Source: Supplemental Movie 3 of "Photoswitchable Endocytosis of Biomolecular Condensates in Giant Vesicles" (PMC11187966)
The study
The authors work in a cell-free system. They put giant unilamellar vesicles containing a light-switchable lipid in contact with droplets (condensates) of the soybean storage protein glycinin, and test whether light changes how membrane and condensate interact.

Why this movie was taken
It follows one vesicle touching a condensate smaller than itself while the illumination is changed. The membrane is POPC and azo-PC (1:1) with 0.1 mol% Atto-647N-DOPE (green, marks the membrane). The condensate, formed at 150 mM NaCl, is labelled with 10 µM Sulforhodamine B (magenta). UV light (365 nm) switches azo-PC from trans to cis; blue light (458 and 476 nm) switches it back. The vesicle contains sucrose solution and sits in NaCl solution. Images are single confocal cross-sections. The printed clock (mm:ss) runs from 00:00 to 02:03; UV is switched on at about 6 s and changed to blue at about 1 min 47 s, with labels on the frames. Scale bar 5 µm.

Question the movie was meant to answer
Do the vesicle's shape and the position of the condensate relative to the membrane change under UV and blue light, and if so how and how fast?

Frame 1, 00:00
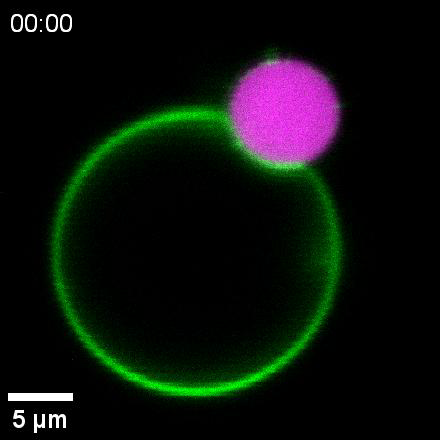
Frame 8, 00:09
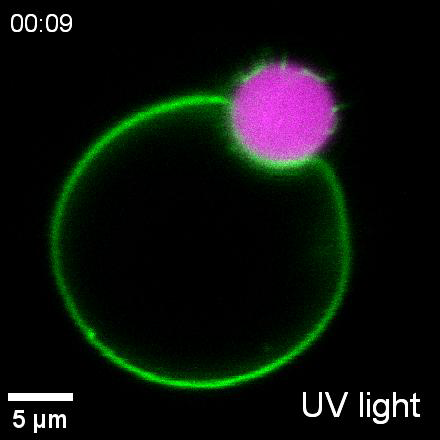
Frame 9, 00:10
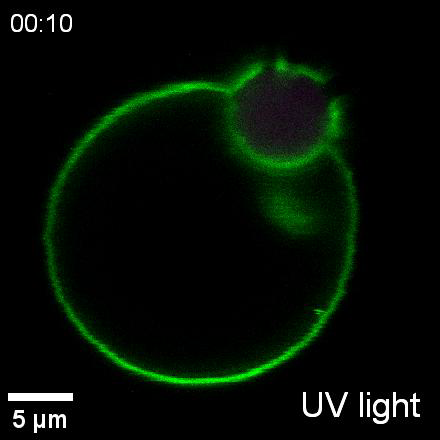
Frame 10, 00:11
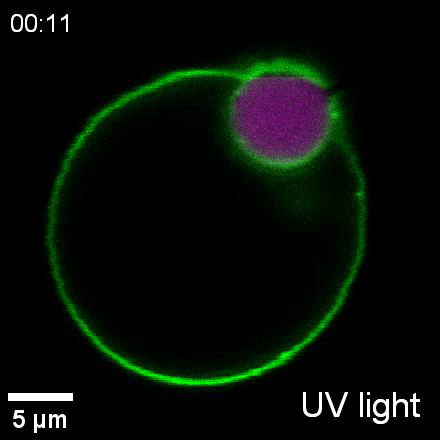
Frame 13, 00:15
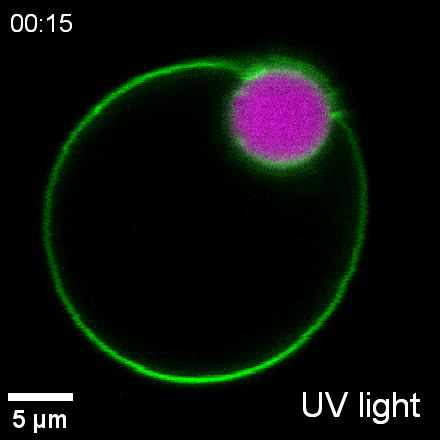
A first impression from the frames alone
The small condensate stays fixed while the larger vesicle moves, so it may be anchored out of plane. Seen: through wrapping and release the droplet centre stays within roughly 0.6 µm, while the centre of the vesicle section moves about 3 to 3.5 µm toward it and then most of the way back. Established: two freely floating bodies pulling on each other should share the motion according to drag, so a droplet about 8 µm wide should move more than a vesicle over 20 µm wide. Inference: something out of plane, perhaps the coverslip, holds the droplet. A droplet touching glass could not be fully wrapped, so the hidden open neck could lie at that contact. This would explain the absent drift, the closed-looking section and the fast release together. It would also mean that the measured speeds include friction on the anchored side.

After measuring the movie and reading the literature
Droplet held in place while vesicle moves
In this movie the small protein droplet is held almost still sideways while the much larger vesicle moves over it; free droplets in one companion movie also stay put, which suggests sticking to the glass, but the glass contact in this movie was not seen.

What was not tested comes first: no side view or z-stack with the coverslip exists for this pair, and S3 contains no free droplet. That the glass holds the droplet is inferred, and an open neck at the glass was not seen.

The motion itself is confirmed, in one pair. Under UV the droplet centre shifts 0.57 µm and comes back. The vesicle section centre shifts 3.7 µm towards it and 2.8 µm back. The droplet's steps are about 0.01-0.02 µm in the dark and under UV, where a free sphere should step 0.2-0.4 µm, and green spikes keep their angle within 1° in 10 of 10 sampled frames. So it is held sideways. The vesicle is also still before UV.

The case for glass comes from one movie. In S4, 11 of 11 measured free condensates have net shifts of at most about 0.31 µm, against about 1.5-3 µm expected. Ten of them fit spheres resting on one plane, cut by a slice that rises under UV. The fit is good at most times but looser under full UV, its starting height drifts, and droplets are near saturation. Step noise of small S4 droplets, up to 0.24 µm, does not separate them from wall-slowed diffusion.

Other pairs are mixed. The vesicle moves at least twice as far as its droplet in 3 of 6 pairs: S2 and two in S4. It does not in S5, S7 or the third S4 pair. Two of six bound S4 droplets move 1.7-2.6 µm. Any hold is therefore not general.

The optical section also changes in S3: the droplet section shrinks from 4.07 to 3.33 µm, the vesicle section widens from 10.7 to 12.6 µm and the membrane line sharpens. A focus rise of about 2 µm would do this, but S4 fitted only 0.9 µm, so vertical motion of the droplet remains a strong rival. Either way one slice cannot show the underside.

Figs 2d, 5a and S1 show this pair. They concede focus problems, but plot no positions and show no glass. The authors read their 3D projection as full enclosure, which counts against an open neck. The nearest opened paper, PMC11145189, already reports condensate adhesion on BSA-treated glass. What is left as new is the tracking: a vesicle moving over a laterally held droplet, and a caution that speed and closure here may include a surface contact.

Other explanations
1. Held, but by something other than glass (debris, a hidden neighbour, or the attached vesicle). About 25%. For: S3 has no view of the glass, and the vesicle is itself still before UV. Against: the droplet stays still while the vesicle moves 3.7 µm, so the vesicle alone is a poor anchor. 
2. Sedimented but free to slide. About 10%. Against: S3 steps are about 9 times or more below even wall-slowed diffusion in the dark and under UV, about 4.6 times in the last frames. The viscosity and wall factor are assumed. 
3. Droplet rises or sinks during wrapping, with no focus change. About 35% for the S3 radius fall; compatible with a lateral hold. For: the shift needed is larger than the S4 focus rise. Against: free S4 droplets also shrink at the UV step. 
4. Stage drift or registration to the droplet. Below 5%. No shifted borders; in S4 vesicles move among still droplets. 
5. Apparent vesicle motion from optical section only. About 10% as sole cause. A focus change does not shift a sphere's section centre, and S2's vesicle moves 3.1 µm while its radius goes only from 6.3 to 6.7 µm. Tilt or non-spherical shape could still contribute.

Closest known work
Nearest opened: PMC11145189 (passages). BSA and mPEG/BSA passivation is often insufficient against condensate adhesion and spreading on glass; on PF127 condensates rotate and move freely. Same: condensates on BSA glass. Differs: other proteins, no vesicles. 
PMC11187966 (source, opened in passages): same movie; concedes out-of-focus centres and possible relative displacement, without tracking. 
PMC10203268 (opened in passages): same group, glycinin and GUVs on BSA-coated coverslips; nothing on anchoring in the passages read. 
PMC12262706, PMC10625111: abstract openings only. 
Left as new: position tracks showing the vesicle moving over a laterally held droplet in S3 (and 3 of 6 other pairs), and the shared radius change of free droplets in S4.

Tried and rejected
Stage drift or registration: no shifted borders; S4 free droplets still while vesicles move. Uniform shrinkage or bleaching in S4: the largest droplet grows. A general rule that droplets stay fixed: S5, S7, one S4 pair and 2 of 6 S4 bound droplets speak against it. Frame 83 double contour: contour and illumination change together, so no speed was taken. S6 neighbours dim and recover while UV stays on: a sign of focus or height change, not fitted; it also shows such changes need not follow the light. Radii in saturated blue frames were not used. The smallest of 11 free S4 droplets was left out of the sphere model. Several S4 list entries with zero movement were burned-in scale text and were discarded.

